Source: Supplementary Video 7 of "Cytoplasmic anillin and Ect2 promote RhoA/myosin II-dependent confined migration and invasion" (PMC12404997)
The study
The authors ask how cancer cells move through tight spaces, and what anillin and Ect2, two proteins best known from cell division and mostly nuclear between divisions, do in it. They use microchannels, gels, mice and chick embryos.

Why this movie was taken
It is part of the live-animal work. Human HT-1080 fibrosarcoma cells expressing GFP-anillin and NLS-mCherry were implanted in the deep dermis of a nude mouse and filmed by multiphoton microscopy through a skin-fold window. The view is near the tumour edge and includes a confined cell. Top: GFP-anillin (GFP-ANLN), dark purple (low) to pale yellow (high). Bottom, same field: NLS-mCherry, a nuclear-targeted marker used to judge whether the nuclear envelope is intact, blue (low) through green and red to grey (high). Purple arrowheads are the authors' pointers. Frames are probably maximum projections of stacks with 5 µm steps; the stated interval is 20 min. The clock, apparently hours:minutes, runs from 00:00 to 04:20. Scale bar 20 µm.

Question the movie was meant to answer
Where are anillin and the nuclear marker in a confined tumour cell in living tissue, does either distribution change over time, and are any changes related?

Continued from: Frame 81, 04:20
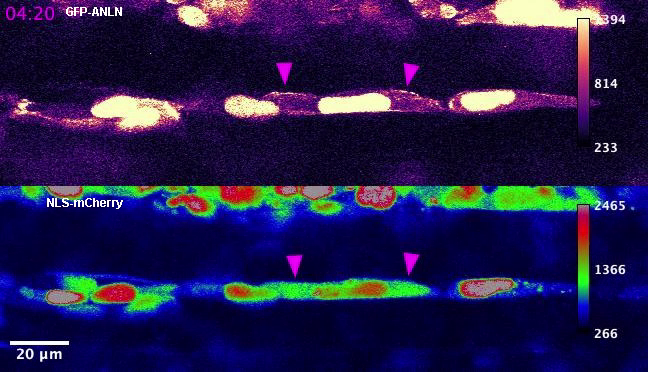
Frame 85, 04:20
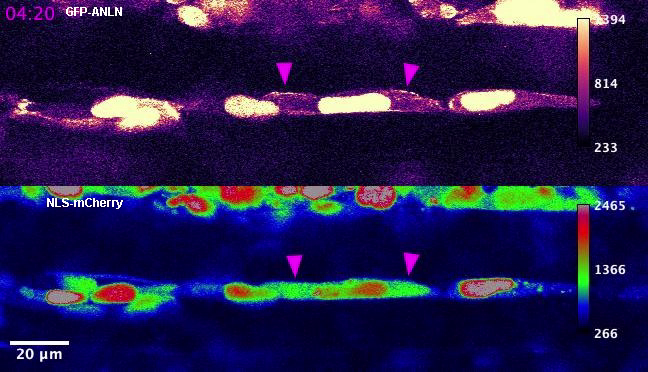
No biological time passes here: the clock stays at 04:20 and the cells and both markers are unchanged, so the movie ends without showing whether the follower's envelope ever reseals.

The held view sharpens the comparison between the two cells. The leader keeps NLS-mCherry strongly nuclear yet has anillin in its process and in an arc behind its nucleus, so anillin outside the nucleus does not by itself report a current leak. A companion in vivo movie from the same study makes the same point: edge anillin in a confined cell whose NLS-mCherry stays nuclear. In the follower, NLS-mCherry filled the cytoplasm gradually from about 01:40, anillin sharpened at the cell edge at 02:40, and the nucleus dimmed clearly only from 03:40. That overlap is compatible with leakage feeding the cortex, but it does not establish cause or order.

Small NLS-mCherry spots still lie ahead of the leader's nucleus without clear anillin counterparts, as they have throughout, so vesicles or autofluorescent granules remain the likeliest reading.

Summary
These HT-1080 cells move end to end through a narrow dermal track. Anillin and NLS-mCherry are normally held in the nucleus; confinement can break the envelope, freeing both, and anillin can then bind cortical actomyosin. The follower's elongated nucleus is rich in both markers at 00:00, with a faint NLS-mCherry haze just ahead. From 01:40 to 02:20 the haze strengthens at both ends and thin anillin edges appear, while nuclear NLS-mCherry holds. At 02:40 anillin sharpens into edge lines. The cell pulls up its rear at 03:00; from 03:40 its nucleus loses NLS-mCherry while the cytoplasm stays filled. There is no visible recovery by 04:20. Its nucleus stays long and smooth, so division is unlikely. The leader's nucleus appears at 01:00, most likely by moving into the imaged depth, advances about 23 µm between 01:40 and 03:20, then stalls, keeping NLS-mCherry strongly nuclear. Cells behind slide in both directions and overlap, and one neighbour's nucleus drops back past the follower's rear after 03:20.

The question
The movie answers partly. Anillin and NLS-mCherry are both concentrated in the confined follower's nucleus at first. Later, anillin lies along the cell edge while NLS-mCherry spreads diffusely through the cytoplasm; 02:40 shows the anillin best and 03:40 to 04:20 the marker, most cleanly at the front. The nucleus-to-cytoplasm contrast for NLS-mCherry falls gradually, from about threefold at 01:40 to 1.6-fold at 04:20, and the opposing change at 03:40 favours an envelope leak. The link is one of overlapping timing, from one cell. Saturated nuclear anillin hides any loss, focus may contribute, and faint anillin edges at 01:40 leave the order unclear. The movie shows neither the rupture site, resealing nor an effect on migration.

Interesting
1. The leader has anillin in its process and, later, behind its nucleus, while NLS-mCherry stays nuclear. A companion in vivo movie (Supplementary Video 8) likewise shows edge anillin without clear leakage. Cortical binding may retain anillin after an earlier rupture, or a cytoplasmic pool may exist. Presence: sure; cause: unsure. Test by laser-rupturing nuclei and comparing the return of both proteins, with a binding-deficient anillin mutant.

2. The follower's partition runs down over more than two hours instead of collapsing and recovering. Confinement may delay repair, reopen the envelope repeatedly or weaken import. In a channel movie from the study (Supplementary Video 5), the contrast falls abruptly and then recovers only partly for over an hour. Moderately sure of the decline, unsure why. Test with faster imaging of BAF or CHMP4B at ruptures, plus photobleaching to measure import.

3. Neighbouring cells pass in opposite directions, and the follower's nucleus seems to keep its length as another slides away. The track may be wider in depth than it looks, with cells sharing it. Sure of the opposing movement, unsure of contact. Test with membrane labels, collagen second-harmonic imaging and finer depth steps.

